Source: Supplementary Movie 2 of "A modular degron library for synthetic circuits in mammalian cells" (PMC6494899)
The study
The authors build a set of degrons, tags fused to a protein to alter its half-life, and test them in mammalian cells, including inside a synthetic gene circuit switched on by doxycycline.

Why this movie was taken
It follows the circuit in human HEK-293 cells when its repressor, L7Ae, carries the UbM tag. The cells were transfected with two plasmids (pCHX301, pCHX308) and given doxycycline. Fast-FT, a fluorescent timer protein with a blue and a red form, is the circuit's reporter. L7Ae is designed to block translation of Fast-FT mRNA; Citrine, made with L7Ae but released from it by a self-cleaving peptide, reports L7Ae induction. Four panels: bright-field (top left), Fast-FT blue (top right), Fast-FT red (bottom left), Fast-FT blue plus Citrine (bottom right). The red circle in the blue panel is not explained in the legend. Images every 20 min for about 40 h; printed clock h:min:s; scale bar 100 µm.

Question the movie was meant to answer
Do the Fast-FT and Citrine signals change over time in these cells after doxycycline, and if so, when and in which cells?

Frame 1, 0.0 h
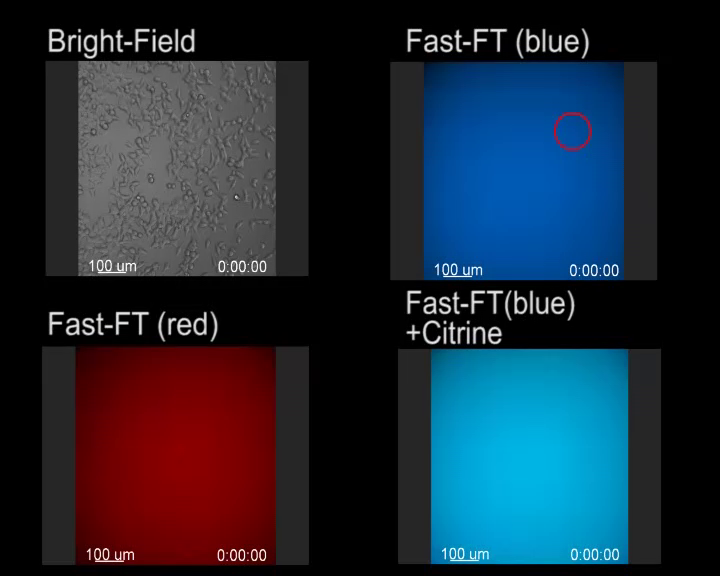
These HEK-293 cells carry a two-plasmid circuit in which a reporter and its repressor start from the same signal but one step apart. By design, doxycycline turns on the Fast-FT gene directly and, in parallel, an activator, TtgR-VP16, that then drives L7Ae, so Fast-FT gets a head start. L7Ae, an archaeal RNA-binding protein, is known to grip a kink-turn (C/D box) motif in an mRNA and hinder translation, here of the Fast-FT message. In other work, Fast-FT blue peaks about 15 minutes after synthesis and red reaches half-maximum at about 7 h (PMC8952768), so blue reports recent synthesis and red reports older protein. Fast-FT here also carries a triple ubiquitin-based tag (UbVR) that probably shortens its life. Citrine is made with L7Ae but separates from it, so it reports L7Ae production, not survival. Cells normally clip off the ubiquitin of UbM and expose an N-terminal methionine, usually a fairly stabilising end, so L7Ae probably persists. The experiment asks whether Fast-FT appears and is then shut down as L7Ae builds up.

At time zero the cells have little or no detectable reporter: none stands out as blue or Citrine, including inside the circle, though the haze could hide weak expression. One faint red speck near the centre is already present, so it cannot be a product of this induction. The population is attached and subconfluent, mostly spindly cells with open substrate between them. A few are rounded, perhaps dividing, loosely attached or dying.

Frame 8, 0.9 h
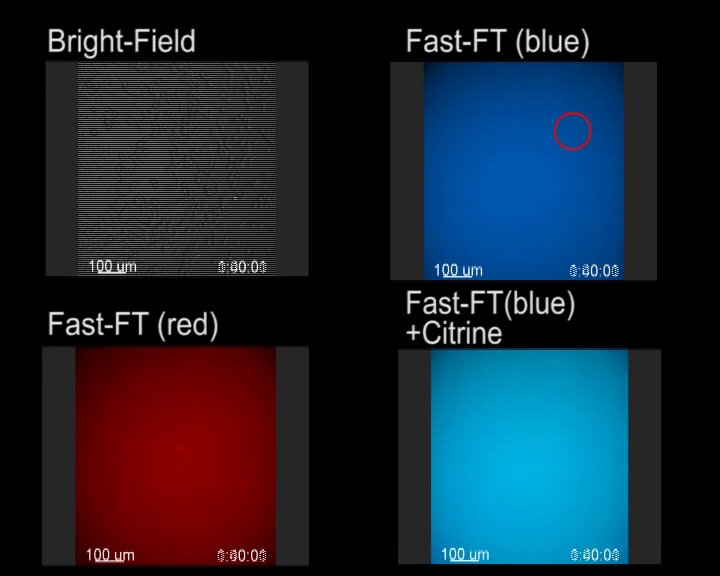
The cells have still not made enough reporter to detect, about 40 minutes to 1 hour in by the printed clock. No cell, inside the circle or elsewhere, rises clearly above the haze in the blue or Citrine-containing panels, and the faint specks in the red panel are too weak to call expression. A silent first hour is expected: doxycycline must enter the cell and engage its regulator, then mRNA must be transcribed, exported and translated, and each fluorophore must mature. The lack of Fast-FT is therefore probably this start-up lag rather than repression, since Citrine gives no sign yet that L7Ae is being made, although weak expression could be hidden.

The cells keep their spindly shapes and nearly the same positions through 40 minutes, with no evident mass rounding or detachment. The dark, striped bright-field view at the end is a video fault, not cell loss.

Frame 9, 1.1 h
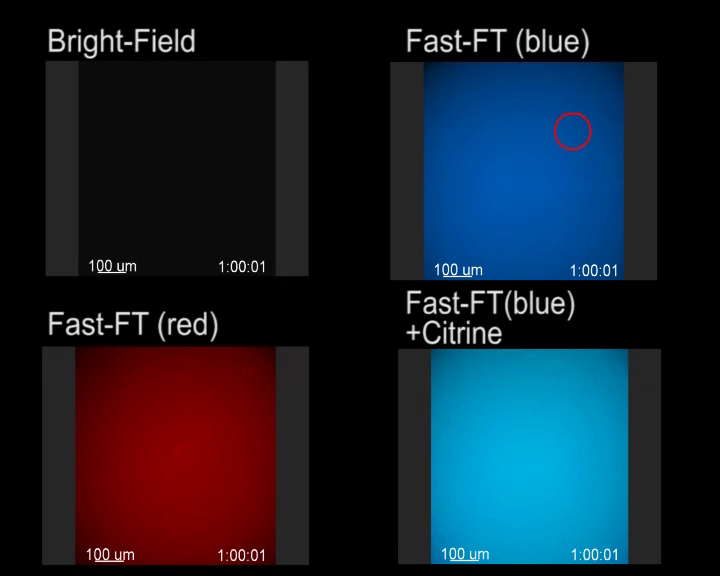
The circuit is still below detection one hour in by the printed clock. No cell rises above the haze as Fast-FT blue, either inside the circle or elsewhere, and none stands out in the panel that adds Citrine. The few faint specks in the red panel have not clearly strengthened. Because red Fast-FT takes hours to mature, protein first made after doxycycline could hardly show there yet, so they are more likely debris, autofluorescence or slight leak.

With both blue Fast-FT and Citrine absent, the cells are probably still building up mRNA and the first protein. Repression cannot be judged until Fast-FT has appeared or Citrine shows that L7Ae is being made.

The bright-field image is blank at this time point while the fluorescence panels are intact, so it says nothing about cell shape or survival; the earlier striped view was probably a blend of the 40-minute image with this blank one.

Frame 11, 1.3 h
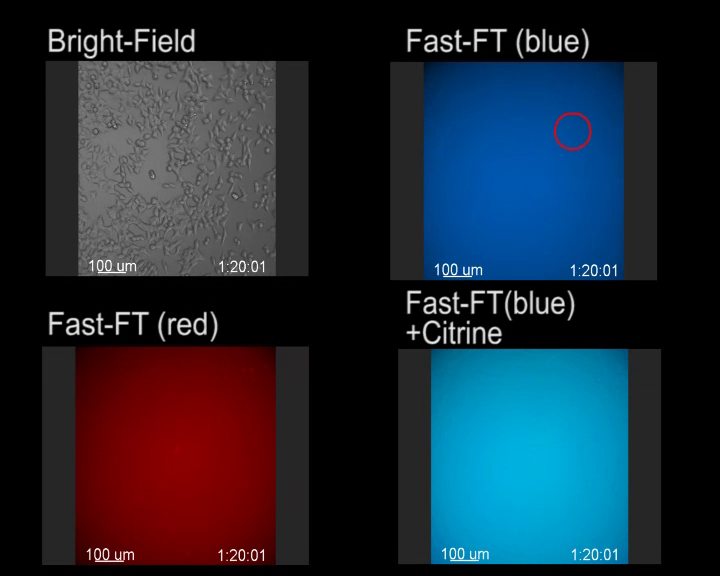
The cells have come through the start of induction intact but still make too little reporter to see at 1 h 20 min on the printed clock. With bright-field restored, they remain attached, mostly spindly and subconfluent, with the same open patches of substrate and only scattered rounded cells or small clumps, which confirms that the blank image was a recording gap. The silence therefore does not come from widespread cell death or detachment.

No cell rises above the haze as Fast-FT blue, inside the circle or elsewhere, and none appears in the panel that adds Citrine. The faint red specks have not grown, so they still give no evidence of maturing Fast-FT. The cells are probably still in the lag of transcription, translation and fluorophore maturation. Without detectable Citrine, this movie gives no sign yet that L7Ae is being made, so the missing Fast-FT cannot be credited to repression.

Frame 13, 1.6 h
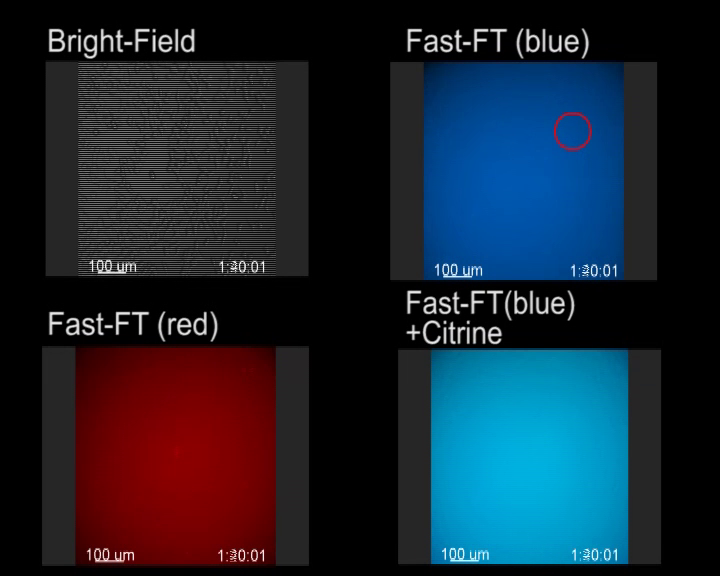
The circuit shows no detectable output as the printed clock passes from 1 h 20 min to 1 h 40 min. No cell rises above the haze as Fast-FT blue, inside the circle or elsewhere, and none appears in the panel that adds Citrine. The red specks have not strengthened, so they still give no evidence of maturing Fast-FT.

The continued silence still fits the start-up lag. Citrine itself needs time to fold and mature after translation, so some cells may already hold a little L7Ae without showing it. Weak expression under the haze, or poor induction, would look the same, and only later signal can separate these.

The striped bright-field view mixes two time points, the later one apparently blank, so it cannot show a new change in cell shape or attachment; the cell outlines still visible belong to the earlier image.

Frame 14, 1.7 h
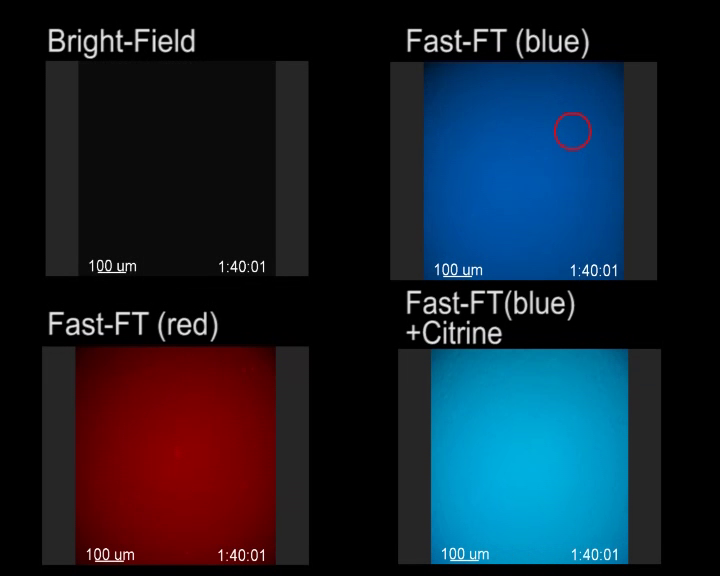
The cells still show no detectable circuit output at 1 h 40 min on the printed clock. No cell rises clearly above the haze as Fast-FT blue, inside the circle or elsewhere, and none stands out in the panel that adds Citrine. The faint red specks are unchanged, so they still give no sign of maturing Fast-FT.

Blue Fast-FT is the form expected to appear soonest after synthesis, so its absence suggests that little of the reporter has yet been translated, or that what exists is lost in the background. Transcript and protein are probably still building up. Early block by L7Ae cannot be excluded, but without visible Citrine nothing here supports it.

Bright-field is blank at this time point, as at 1 h, which confirms that the preceding striped view mixed two images; cell shape and survival cannot be judged here.

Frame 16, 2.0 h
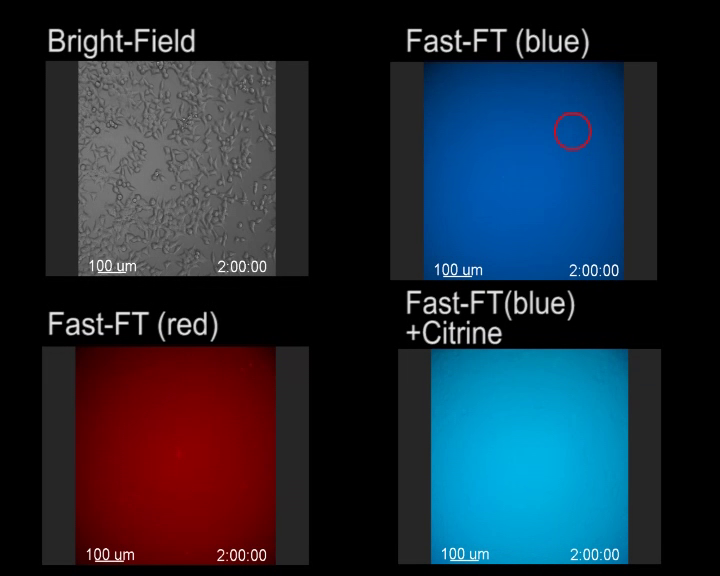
The cells reach 2 h on the printed clock alive-looking and attached, but still without clear circuit output. With bright-field back, most remain spindly and subconfluent around the same open patches of substrate, and rounded cells are still confined to scattered individuals and small clumps. Doxycycline and the transfected plasmids have therefore caused no widespread detachment so far.

No cell rises convincingly above the haze as Fast-FT blue, though there is the barest hint inside the circle, and none stands out clearly in the panel that adds Citrine. The red speck near the centre is somewhat stronger than at 1 h and others near a corner persist. The central speck was present before induction could act and keeps its place with no blue precursor beside it, so it is more likely debris, autofluorescence or an optical spot than newly maturing Fast-FT.

Two hours of near-silence is still compatible with slow build-up of mRNA and protein. Weak or rare induction is also possible, since only transfected cells can respond, and repression by L7Ae remains untestable without clear Citrine.

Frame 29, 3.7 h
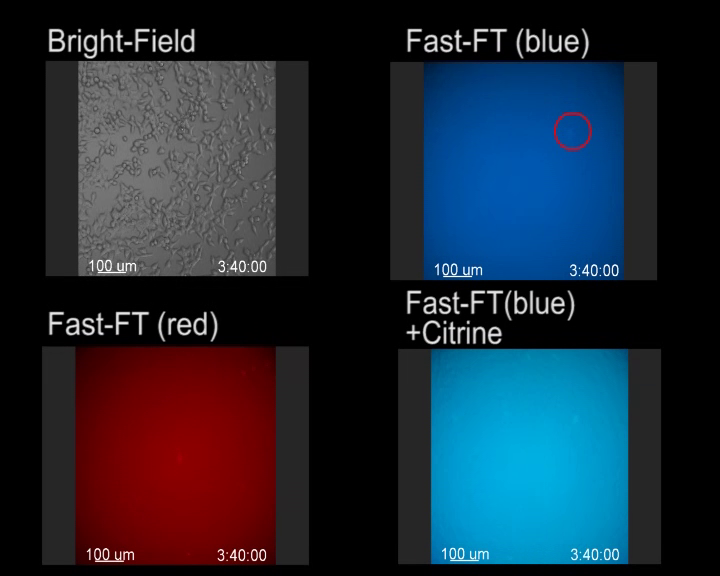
The first cells are now making circuit protein. Inside the circle, Fast-FT blue becomes detectable at about 2 h 40 min on the printed clock and strengthens by 3 h 40 min, so the circle very probably marks this early responder. The panel that adds Citrine brightens at the matching position over the same hour, and by more than the blue alone would give, so Citrine and therefore L7Ae are probably being made there too. A second spot, on the opposite side of the field, brightens in that panel without a counterpart in blue alone, which points to Citrine with little Fast-FT.

A delay of under 3 h fits transcription, translation and fluorophore maturation. The circuit's design gives Fast-FT a one-step head start, yet in this cell the two signals emerge within about an hour of each other. Onset in so few cells probably reflects uneven plasmid uptake. Any L7Ae present has not yet shut down Fast-FT, whose blue signal is still rising.

The red specks do not coincide with the responder, so maturation is not yet evident. The cells have rearranged somewhat but remain attached and mostly spindly, without widespread loss.

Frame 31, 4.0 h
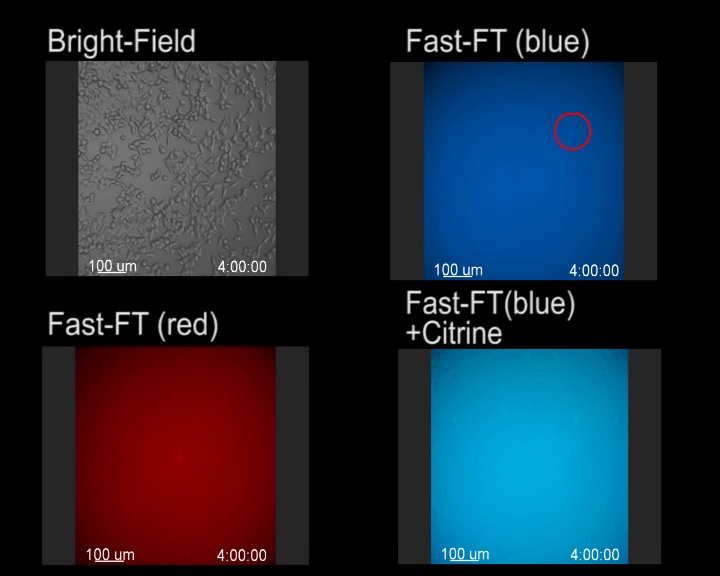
The early responder inside the circle is still holding or slowly adding Fast-FT at 4 h on the printed clock. Its faint blue spot persists, perhaps slightly more distinct and elongated, though that difference is close to flicker. The panel that adds Citrine keeps a spot at the matching position, and persistence across several time points makes a real expressing cell more likely than noise.

A few other weak spots in that panel, including one on the opposite side of the field, still lack clear partners in blue alone. These cells may be making Citrine, and so L7Ae, with little Fast-FT. The L7Ae-Citrine and Fast-FT genes sit on the same plasmid, so uneven uptake of the two plasmids would not by itself separate them; early block by L7Ae could, but so could Fast-FT simply lying below the haze at this low expression.

The red specks are unchanged and none appears at the responder's position, as expected if its Fast-FT is too young or too scarce to show as the mature form. The cells remain attached and mostly spindly, without widespread loss.

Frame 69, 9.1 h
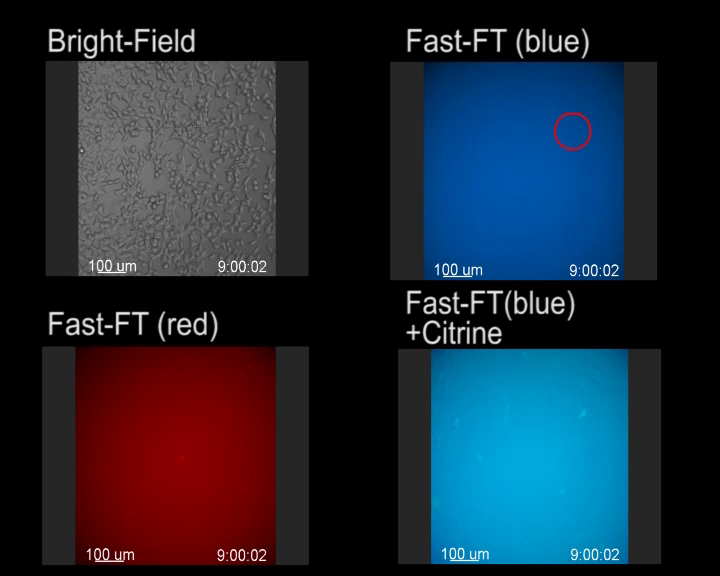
The early responder makes a pulse of Fast-FT and then loses it while its Citrine, and so its L7Ae output, keeps rising. Its blue signal holds at its highest from about 4 to 6 h, fades from about 6 h 20 min and is below detection by about 8 h 20 min to 9 h, while the Citrine-containing signal at the same cell roughly triples from 4 to 9 h and the cell elongates. A few other cells also brighten in the combined panel, with no blue of their own, so most of that gain is Citrine.

This order is what the circuit should give if accumulating L7Ae blocks Fast-FT translation while existing blue protein matures or is degraded. In the study's companion movie of the same tagged Fast-FT without L7Ae, blue cells instead brighten and multiply beyond 9 h, so bleaching is an unlikely explanation, although the cells and plasmids differ. The pulse is small, and only one cell shows it. No red follows at that position, so the protein was probably too scarce, or degraded too soon, for its mature form to show.

The cells spread more evenly into the open patches, probably by migration and some division, without widespread detachment.

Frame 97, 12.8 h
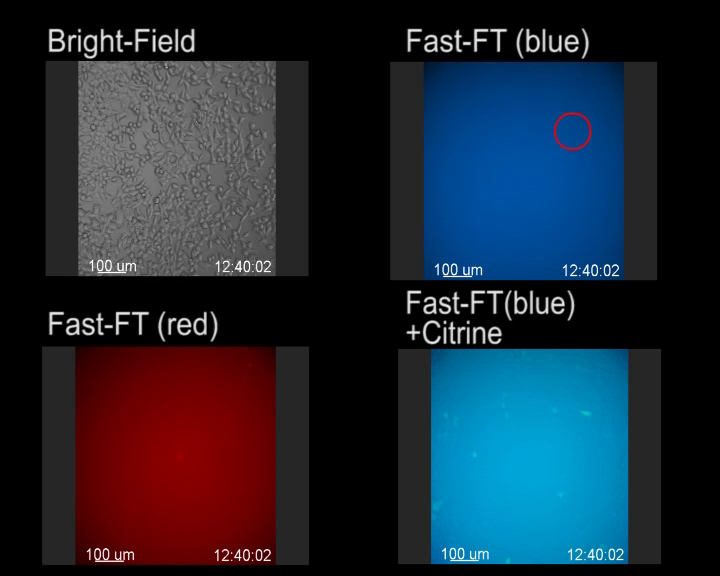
The responding cells keep accumulating Citrine, and therefore keep translating L7Ae, while Fast-FT stays undetectable. Between 9 h and 12 h 40 min the Citrine-containing spots gain contrast gradually. The early responder remains the strongest, and several cells on the far side of the field and near its lower edge become easier to see. Blue alone shows no matching rise, inside the circle or elsewhere, so the gain is mostly Citrine.

Continued L7Ae production without new blue Fast-FT fits translational block by a repressor that persists. Citrine is itself generally long-lived, however, so its build-up does not measure the stability of UbM-tagged L7Ae, and poor Fast-FT expression would look similar. The red specks near the centre and in one corner lack clear Citrine partners, and no red appears at the early responder, so maturation remains unsupported.

The responder changes orientation and its neighbours rearrange, reshaping the open patches. The population looks somewhat denser, probably through division and migration, with no widespread detachment.

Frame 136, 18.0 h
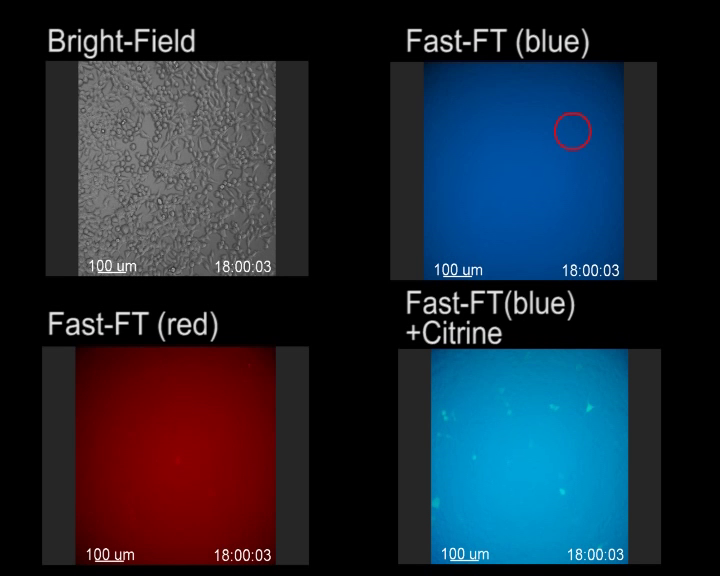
The responding cells go on making Citrine, and so L7Ae, while Fast-FT blue remains below detection. Between 12 h 40 min and 18 h the summed Citrine signal of the field about doubles, most clearly in the early responder's neighbour, in the cell nearer the lower edge and in a pair on the far side that becomes compact and bright. One isolated cell on the far side dims slightly, so accumulation is not uniform; dilution by division, lower expression or a focus shift could explain that.

The early responder moves little but goes from elongated to compact around 14 h, then spreads into a broader, angular shape, consistent with a living, motile cell. No blue reappears inside the circle, which fits sustained repression.

At about 17 to 18 h a faint red signal emerges at the Citrine-bearing cell nearer the lower edge. It could be a little Fast-FT, made too slowly to be seen as blue, that has matured, or autofluorescence. The more strongly Citrine-bearing responder shows no red, so spill-over of Citrine alone is unlikely. The older red specks at the centre and in the corner persist without Citrine partners.

More cells look rounded by 18 h, probably through a mix of division, crowding and perhaps stress, though most stay attached.

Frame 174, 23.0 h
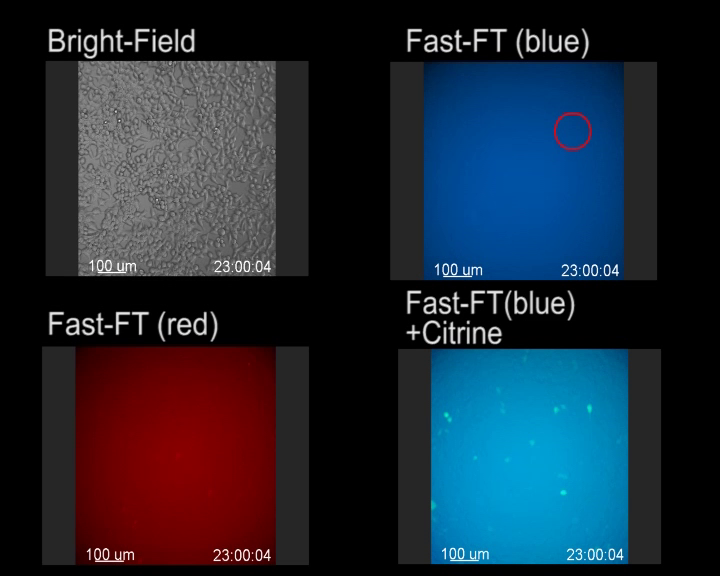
The circuit's L7Ae output spreads and strengthens: between 18 and 23 h the number of clearly Citrine-bearing cells grows by roughly half, while Fast-FT blue remains below detection. New weak signals emerge near the centre, the top and the early responder's side of the field, in cells that probably received fewer plasmids or accumulate protein more slowly. The pair on the far side and the cell nearer the lower edge gain most, by well over half. Their summed signal grows, so the brightening is real accumulation and not only the same Citrine packed into a rounder body.

The responder's neighbour, one broad body at 18 h, resolves by about 19 h 20 min into a brighter and a dimmer body. This may be a division, or two touching cells moving apart; the unequal Citrine makes a simple equal division less certain. The early responder loses its angular spread and is compact by 22 to 23 h. The cell at the far edge shows less signal as it moves out of view.

Blue does not return inside the circle. The faint red at the Citrine-bearing cell nearer the lower edge strengthens to about 21 to 22 h, while equally bright Citrine cells show none. It may be a trace of matured Fast-FT that escaped the block, but without visible blue autofluorescence is as likely. The surrounding cells keep crowding into open patches, without widespread detachment.

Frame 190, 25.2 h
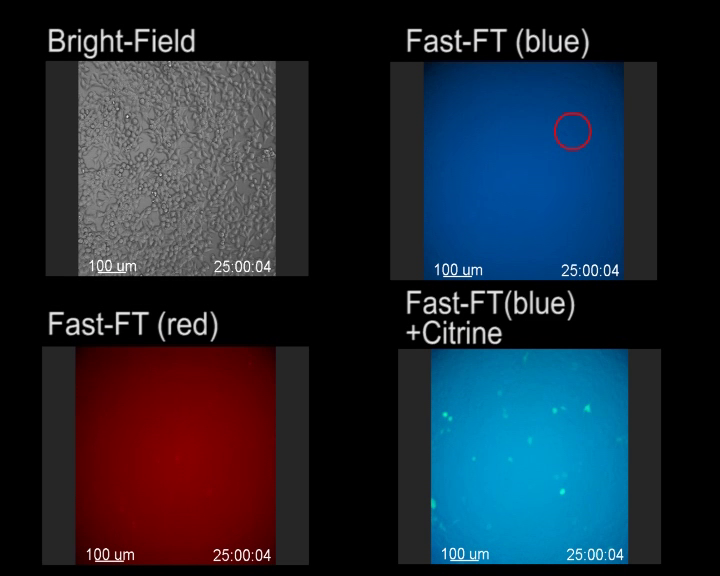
The responding cells are still gaining Citrine, though more slowly, so L7Ae synthesis continues to outrun loss and dilution. Between 23 and 25 h the summed Citrine signal rises by roughly a sixth, with the early responder, the cell nearer the lower edge and the central cell all contributing, and several weak cells become easier to see.

The early responder spreads again from compact to a broader, angular form by 25 h, so its earlier rounding was reversible and not the start of death. The paired cells on the far side stay bright and distinctly separate, while the central cell becomes slimmer without losing Citrine.

No Fast-FT blue returns inside the circle or elsewhere, as expected if L7Ae still blocks the message. The cell nearer the lower edge keeps its faint red at about the same strength, still without blue, and the weak central speck, which has no Citrine partner, dims slightly. Surrounding cells keep rearranging around the open patches, many of them rounded, without widespread detachment.

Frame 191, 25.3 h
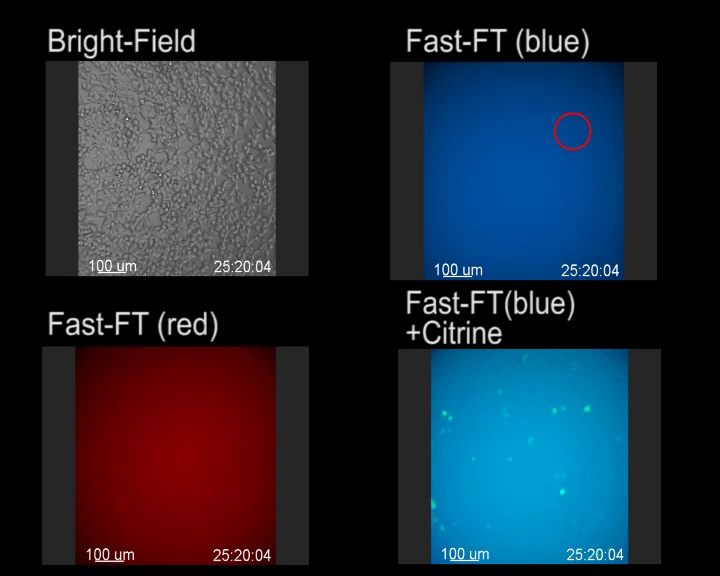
The circuit shows no clear change from 25 h to 25 h 20 min on the printed clock. The same scattered cells hold Citrine at about the same level. The early responder keeps its compact, slightly angular body, and its neighbour and the paired cells on the far side stay essentially in place. Small brightness differences are no larger than frame-to-frame flicker.

Twenty minutes is short against the expected lifetime of Citrine and against the slow rise of the preceding hours, so this steadiness cannot show whether L7Ae synthesis continues or has slowed. Blue Fast-FT remains undetectable inside the circle and elsewhere. The faint red at the cell nearer the lower edge is unchanged, and no other Citrine-bearing cell gains red. Continued translational block is compatible with this, but so is weak reporter expression.

The surrounding cells keep nearly the same arrangement around the open patches. Rounded cells look slightly less crisp, probably from focus or video blending, with no evident detachment.

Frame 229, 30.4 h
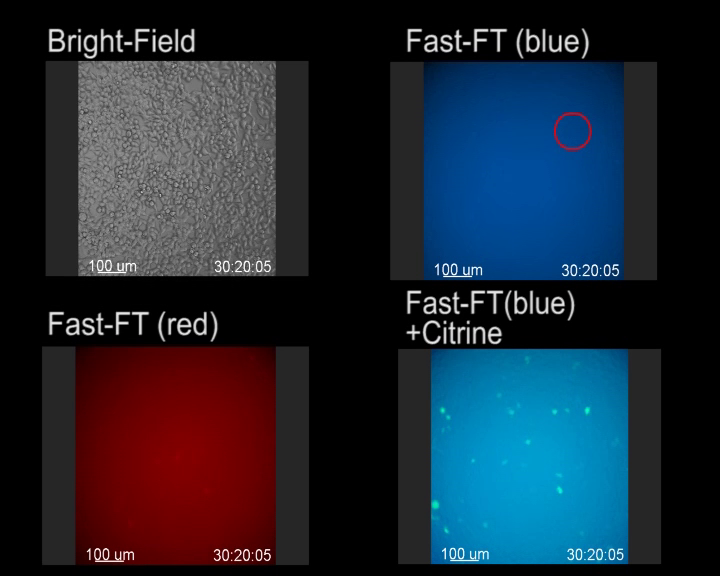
The circuit keeps adding L7Ae output, but now unevenly: from 25 h 20 min to 30 h 20 min the summed Citrine signal rises by about a third, mostly from later cells catching up. The early responder gains only about a tenth, and the cell nearer the lower edge and the far-side pair are nearly level, so in these oldest expressers synthesis is probably approaching balance with loss and dilution. The central cell, cells above it and a newly bright cell near the lower far corner clearly gain Citrine. The far-edge cell becomes fuller and brighter as it moves inward, so its earlier loss of signal was probably movement out of view.

The early responder draws in again from angular to a compact oval, the cell near the lower edge lengthens, and the dimmer partner beside the responder's neighbour holds its signal.

No blue Fast-FT returns inside the circle or elsewhere. The cell nearer the lower edge keeps its faint red, and no other Citrine-bearing cell gains any. Long-lasting translational block fits this, since the cells go on producing the repressor.

The surrounding cells crowd further and narrow several open patches, probably through division and migration. Many are rounded, perhaps from packing, mitosis or stress, without widespread detachment.

